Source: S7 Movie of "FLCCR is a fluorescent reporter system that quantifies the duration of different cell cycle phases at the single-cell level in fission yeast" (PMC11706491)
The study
The authors build a fission yeast (Schizosaccharomyces pombe) strain carrying four fluorescent markers, film unsynchronised living cells, and use it to measure cell cycle phases and growth in different mutants, including cells in which the MAP kinase Sty1 is removed or inhibited.

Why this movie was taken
It is the solvent control for a drug experiment. Reporter cells with normal Sty1 grow in minimal medium (EMM) at 30°C with DMSO, added for imaging without overnight pretreatment. Magenta: mCherry-Pcn1 (nucleus; punctate during DNA synthesis) and mCherry-RitC (cell membrane). Cyan: Sid2-GFP (spindle pole body and division site). Green: SynCut3-mTagBFP2 (nuclear in mitosis, cytoplasmic in S and G2). Single panel; maximum projection of a 3 µm stack, one frame every 3 min. The printed clock (hours:minutes) runs from 00:00 to 06:27, although the caption says 10 h. Scale bar 10 µm.

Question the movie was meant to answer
In solvent-treated cells with normal Sty1, how long does each cell spend in each cell cycle phase, and how does its length change over time?

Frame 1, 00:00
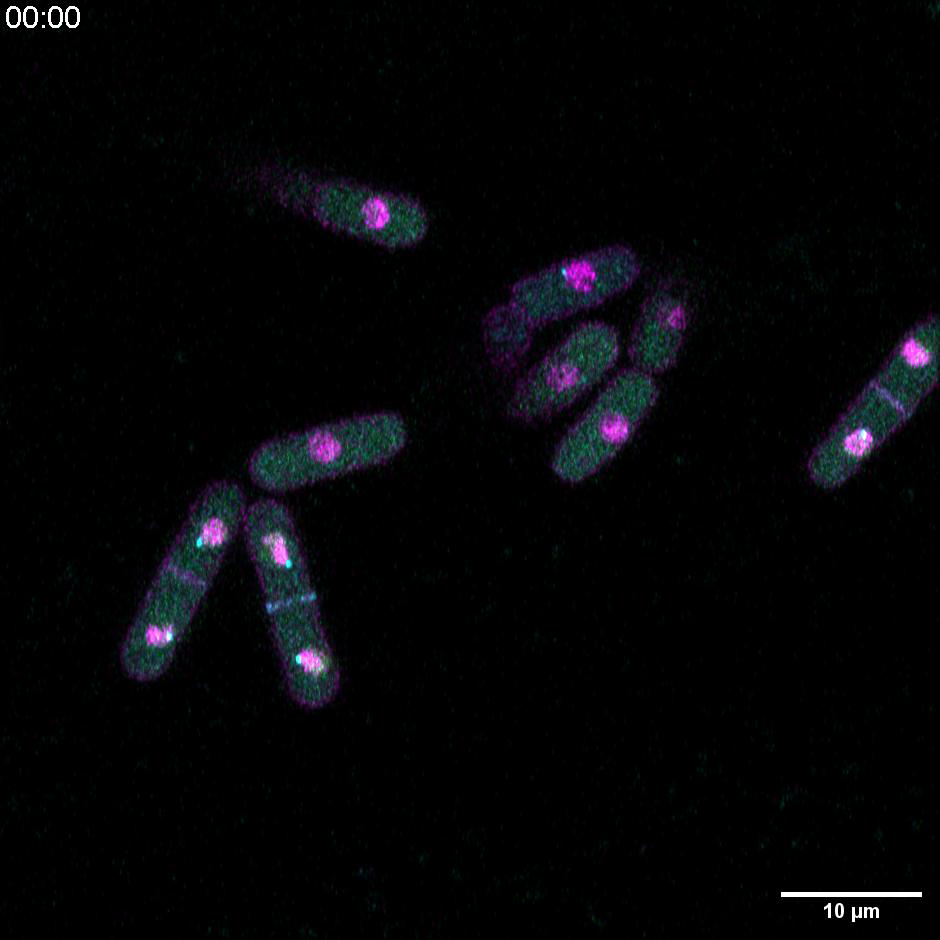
These rod-shaped fission yeast cells normally grow at their tips through a long G2, enter mitosis near a threshold size, and divide at the middle. In this species G1 is short and the next S phase usually begins in the two halves before they separate. The reporters follow that order: SynCut3 enters the nucleus in mitosis, Sid2 marks the spindle pole bodies and then the division site as the septation network fires, Pcn1 (PCNA) gathers into replication foci in S phase, and RitC outlines the membrane, giving length and septum closure. Sty1, the stress MAP kinase, also influences mitotic commitment, so this DMSO control sets the normal timing against which its inhibition can be judged.

The population is asynchronous. Most cells have one nucleus and cytoplasmic SynCut3, which fits G2, although one in the cluster has coarser Pcn1 texture and a Sid2 spot, so its phase is uncertain from one frame. Three longer cells, about 15 µm, have finished nuclear division and hold two well-separated nuclei. One has Sid2 across its middle and at both poles, with some SynCut3 probably still nuclear, so its septation signalling is active. The other two have membrane across the middle with little Sid2 there, probably a later stage.

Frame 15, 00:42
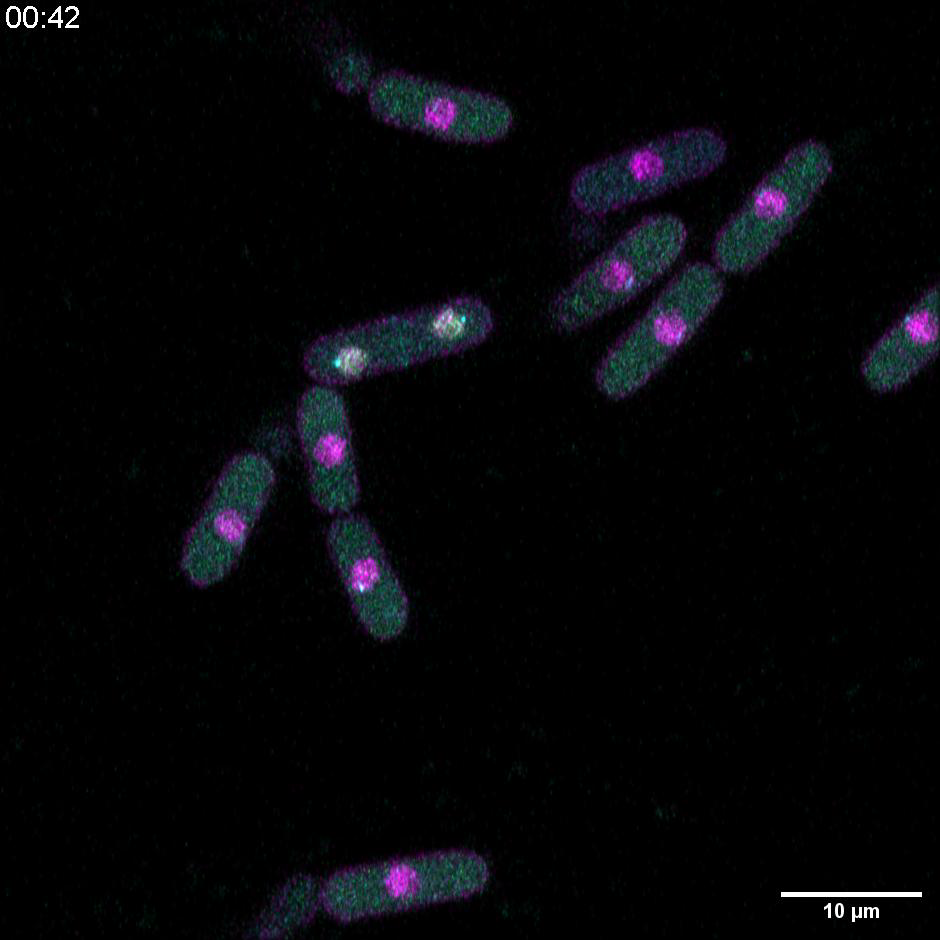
The central cell next to the dividing pair enters mitosis, carries out anaphase and separates its nuclei, all within about 20 minutes of SynCut3 import. SynCut3 is clearly nuclear by 00:27. By 00:36 the cytoplasm is depleted, and the elongating nucleus has a Sid2-marked spindle pole body at each end. By 00:42 two nuclei lie near opposite cell ends, probably pushed apart by spindle elongation. SynCut3 remains in both, as expected while Cdk1 phosphorylation, which drives import, is still being reversed. The cell had grown from about 11 to 14 µm, consistent with size-dependent entry.

The earlier divisions have finished, and the cell with Sid2 across its middle separated last, supporting the earlier staging. Its daughters' nuclei have returned to mid-cell, probably by microtubule pushing, and Pcn1 has changed from bright patches to a more even nuclear signal. That suggests S phase is over and a new G2 has begun, although the projection could hide small foci.

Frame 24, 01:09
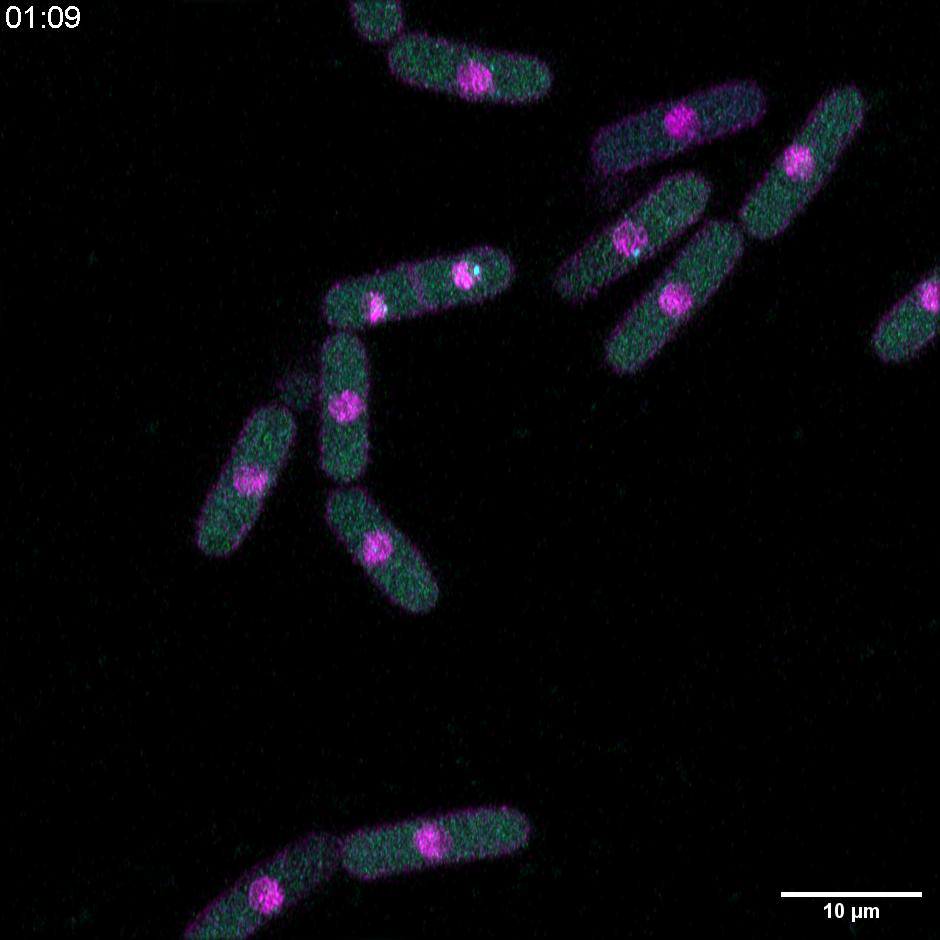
The central cell switches from separating its chromosomes to building a septum, and probably begins replicating DNA before its halves part. Sid2, the kinase ending the septation initiation cascade, reaches the middle by 00:45, within 3 minutes of nuclear separation, and spans it by 00:48. There it is known to promote ring constriction and septum assembly. It fades around 01:00 and leaves the site by 01:06, where RitC now marks membrane across the cell; a projection cannot prove full closure.

SynCut3 drains from both nuclei to the cytoplasm gradually over roughly 00:48–01:06, consistent with Cdk1 substrates being dephosphorylated at mitotic exit. Pcn1 turns bright and patchy in both nuclei by 00:48, before SynCut3 has left, suggesting S phase overlaps both mitotic exit and septation. Sid2 persists at the poles, brighter in one half; whether this asymmetry is regulatory is unclear.

The dividing cell stays near 14 µm, while the joined-end daughters below it each lengthen by about 1.5 µm. Growth machinery has probably been redirected from tips to septum.

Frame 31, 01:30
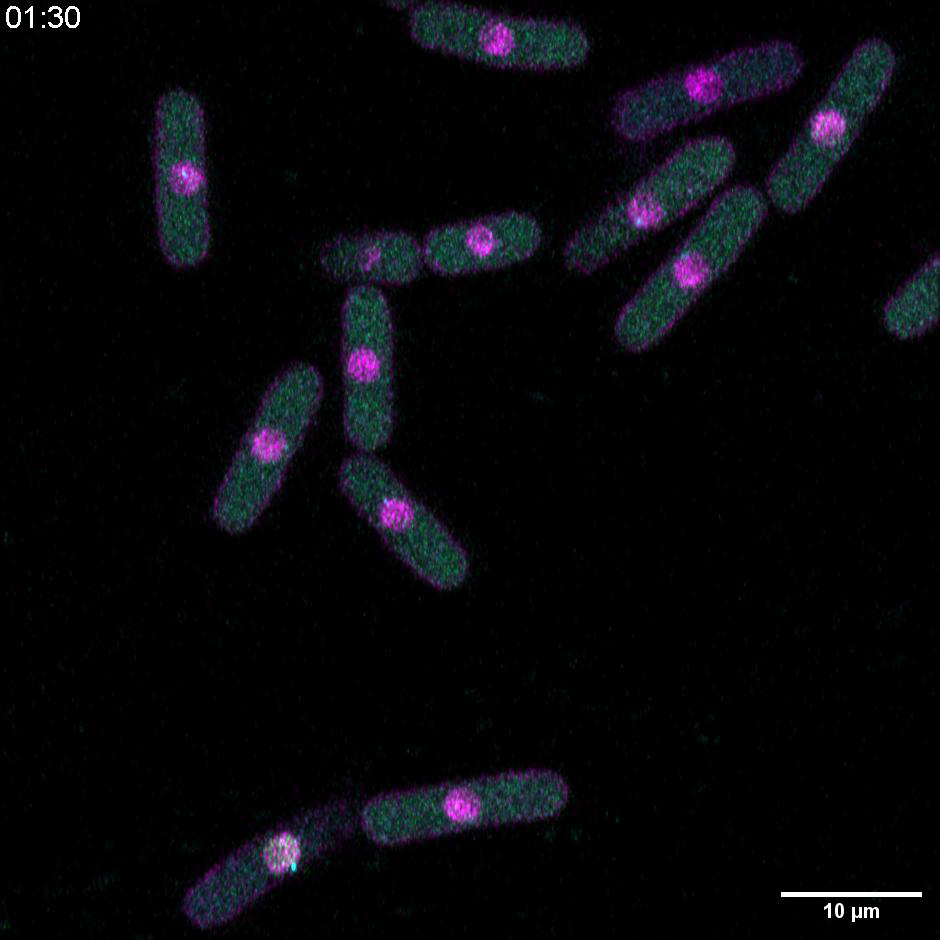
The central cell completes division as its daughters split the septum, while the lower-left cell commits to mitosis. The membrane partition becomes two rounded ends between 01:12 and 01:18, roughly 10 minutes after Sid2 left the site. In other work, Eng1 and Agn1 glucanases digest the primary septum and surrounding wall, letting turgor bulge the new ends. The right daughter is about 8.5 µm long. Its Pcn1 changes from a patchy mass to a rounder nuclear signal, suggesting replication is ending, though its texture remains uneven. The left daughter has probably tilted out of focus, so its dimming is not protein loss.

In the lower-left cell, SynCut3 gathers in the nucleus from about 01:24, and by 01:30 the cytoplasm is depleted beside a Sid2-marked spindle pole, consistent with rising Cdk1 activity. It is about 14–15 µm, but its similarly long neighbour keeps SynCut3 cytoplasmic, so size does not fix the exact moment. A long upper-right cell may be starting import. The lower daughters from the earlier division gain about 1 µm in G2.

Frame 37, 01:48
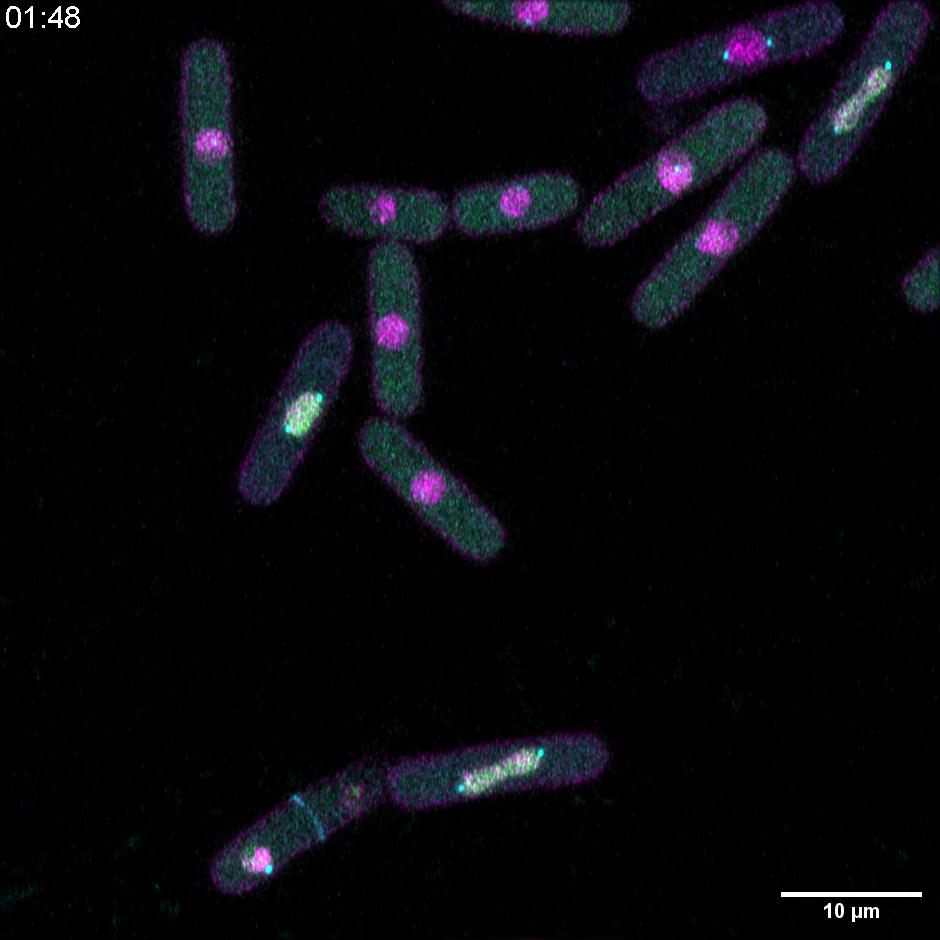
Several cells of similar size enter mitosis within minutes of each other, while the lower-left cell moves on to septation. The lower-left cell elongates its nucleus by 01:36 and separates two nuclei by 01:39. Sid2 reaches its division site by 01:45. At 01:48 SynCut3 is still well above the cytoplasm in its in-focus nucleus, so Cdk1 substrates are only partly dephosphorylated, yet Pcn1 already forms a bright, uneven patch there. S phase may thus be starting before mitotic exit is complete; the other half is too dim to judge.

Its neighbour, about 15–16 µm long, starts SynCut3 import around 01:33–01:36 and is in anaphase by 01:48. A long upper-right cell is also in anaphase then, though its slow import began nearer 01:30. The delay from first import to nuclear stretching is therefore about 10–20 minutes, presumably spent building a spindle and attaching chromosomes. A fourth cell, beside the vertical G2 daughter, is slightly behind, with Sid2 poles flanking its nucleus.

One long cell in the top cluster lacks clear SynCut3 signal, yet its separated Sid2 poles indicate mitosis, so it probably expresses the reporter weakly.

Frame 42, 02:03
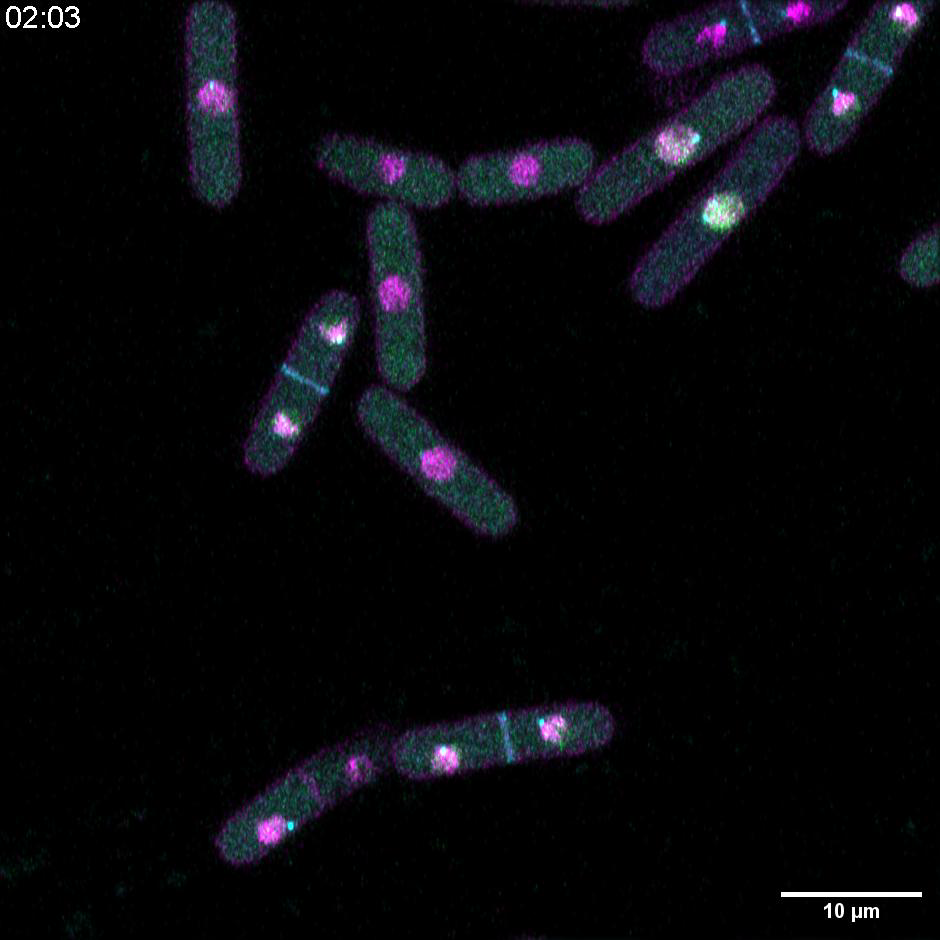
The mitotic cells move into septation, while two cells in the upper cluster commit to mitosis. The upper-right cell recruits Sid2 to its middle by 01:54, with three others following around 01:57, including the weak-SynCut3 cell, whose Pcn1-marked nucleus stretches at 01:51 and splits by 01:54; this supports the earlier reading. Sid2 thus arrives within about 3–6 minutes of nuclear separation, as septation signalling is released by falling Cdk1 activity. SynCut3 is partly lost from these nuclei and Pcn1 gathers into compact bright patches, suggesting S phase is beginning.

In the lower pair, the right-hand cell's nuclei move back from about 10 to 8 µm apart, probably because spindle disassembly frees them. Its neighbour has lost division-site Sid2 after roughly 15 minutes, leaving membrane across the middle, much like the first division.

The two committing cells, both about 16 µm, import SynCut3 at different rates. The G2 cells lengthen by about 0.7 µm, whereas the right-hand septating cell does not.

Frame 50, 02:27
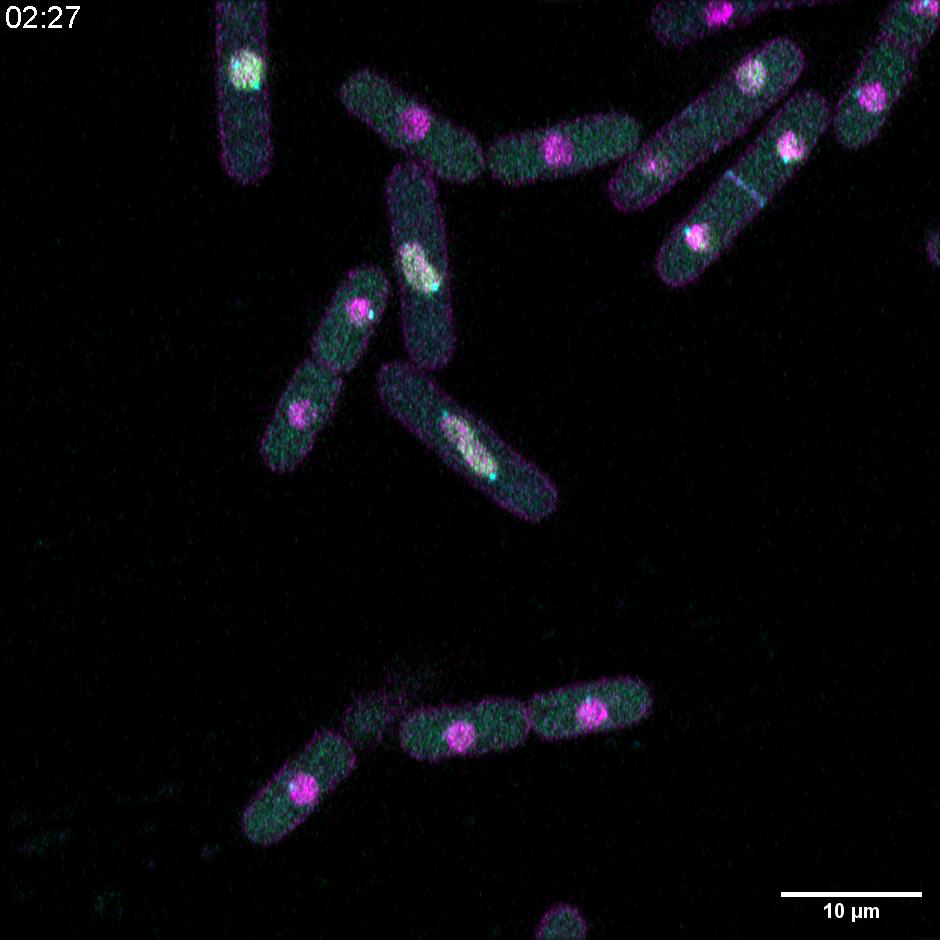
The two joined-end daughters complete a filmed cycle from division to a new mitosis. They import SynCut3 around 02:15–02:18 and, by 02:27, stretch their nuclei between Sid2-marked spindle poles, the vertical cell slightly behind. Having lengthened by about 1.5 µm since 02:03, they reach roughly 15 and 16 µm. Their close timing despite different lengths suggests that inherited state or cycle age may contribute alongside size. The vertical cell at the far upper left also enters mitosis, with nuclear SynCut3 by 02:24.

In the upper cluster, one committed cell separates its nuclei by 02:12 and recruits Sid2 to its middle by 02:18; compact Pcn1 by 02:24 suggests S phase. Its neighbour separates by 02:21.

The central-left cell and lower-right cell lose division-site Sid2 by about 02:15, then split by 02:27, again roughly 10 minutes later. Their Pcn1 becomes rounder, suggesting replication is ending. Meanwhile, the upper pair, born from the central cell's division, keeps elongating in G2, to 11–12 µm.

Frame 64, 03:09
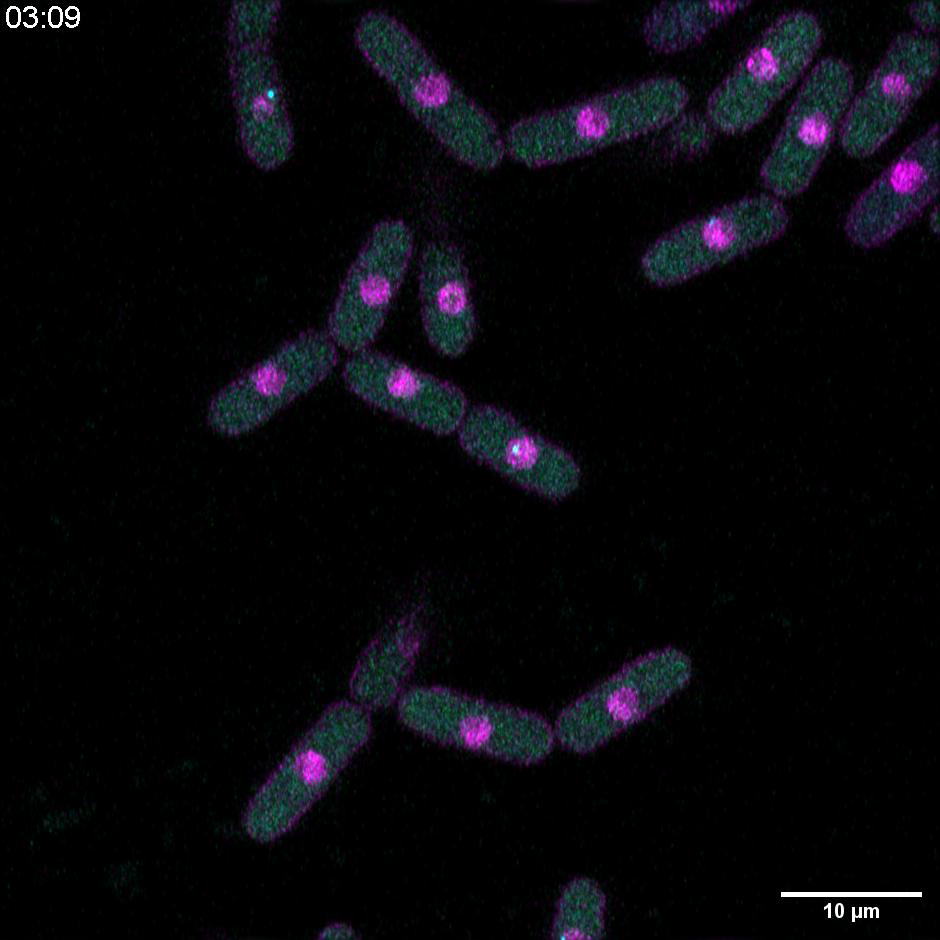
The joined-end pair carries the chromosome sets it has just separated through to four new daughters, leaving nearly every visible cell in S or G2. In the diagonal cell Sid2 first appears at opposite edges of the division site by 02:33, probably at the ring, then spans it in both cells by 02:39. Pcn1 condenses into bright, uneven patches at about the same time, while SynCut3 is still concentrated in the nuclei; it drains to the cytoplasm only by about 02:57–03:03. Replication therefore probably starts before mitotic exit is complete, well before the halves part. Sid2 leaves the septa by 02:54, and both cells split by about 03:03, close to the earlier delay. Pcn1 then becomes rounder and fuller. One diagonal daughter keeps a bright Sid2 pole that its sister lacks.

The upper-cluster septating cells also divide, and the far upper-left cell follows the joined-end pair through nuclear separation and septation. Undisturbed G2 cells each lengthen by about 2 µm, reaching 11–14 µm, whereas the septating pair barely elongated.

The left-hand daughter that blurred after division returns with normal nuclear Pcn1, showing that tilting caused its dimming.

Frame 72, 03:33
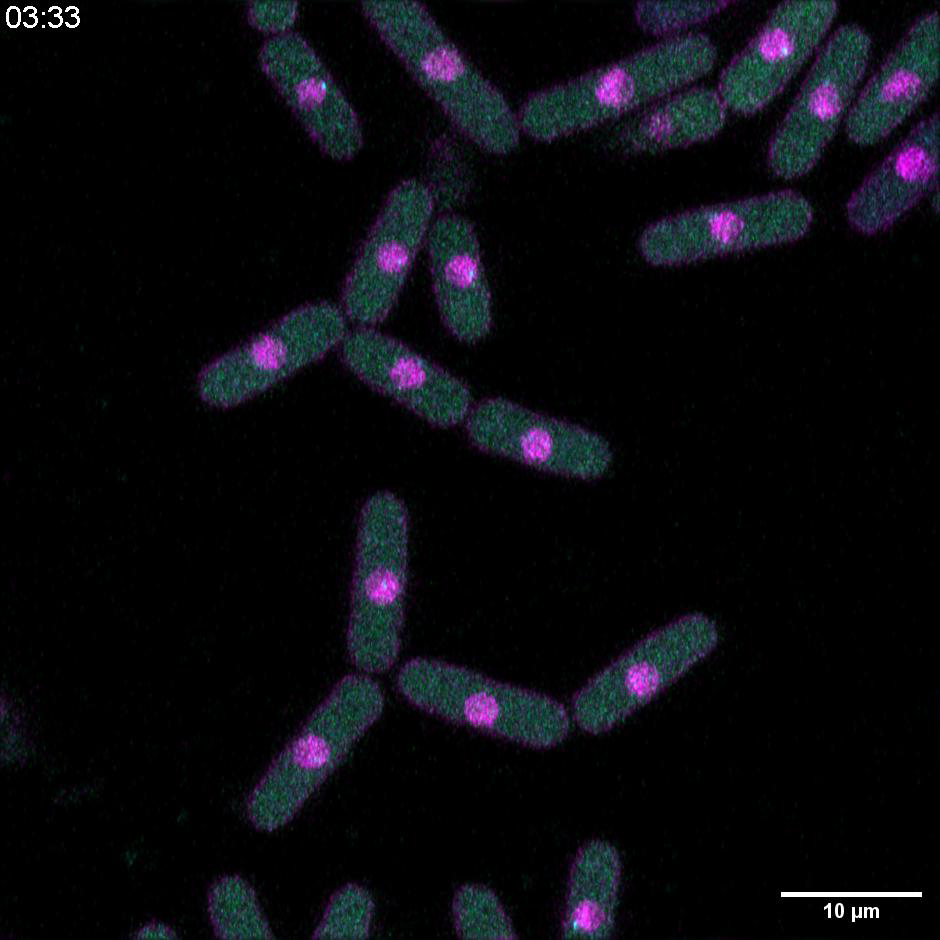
Nearly every visible cell now spends its time growing in G2, the phase that sets most of this species' cycle. No new mitosis begins: SynCut3 stays cytoplasmic throughout. The G2 cells each lengthen by roughly 1–1.5 µm in 24 minutes. The upper pair's right-hand member reaches about 15 µm, within the range where others entered mitosis, so Cdk1 activation may be near.

The far upper-left cell finishes dividing. Its halves are still aligned at 03:12, with patchy Pcn1 and a bright Sid2 pole, but are bent apart by 03:18 as the septum splits. Pcn1 is rounder by 03:33, suggesting replication is ending.

In the diagonal daughters, both about 10 µm long at the start, growth resumes after separation. The persistent Sid2 pole fades by about 03:24, consistent with septation signalling shutting off. Its sister also shows a Sid2 spot at 03:12, so the asymmetry I noted was not all-or-none and may partly reflect focus.

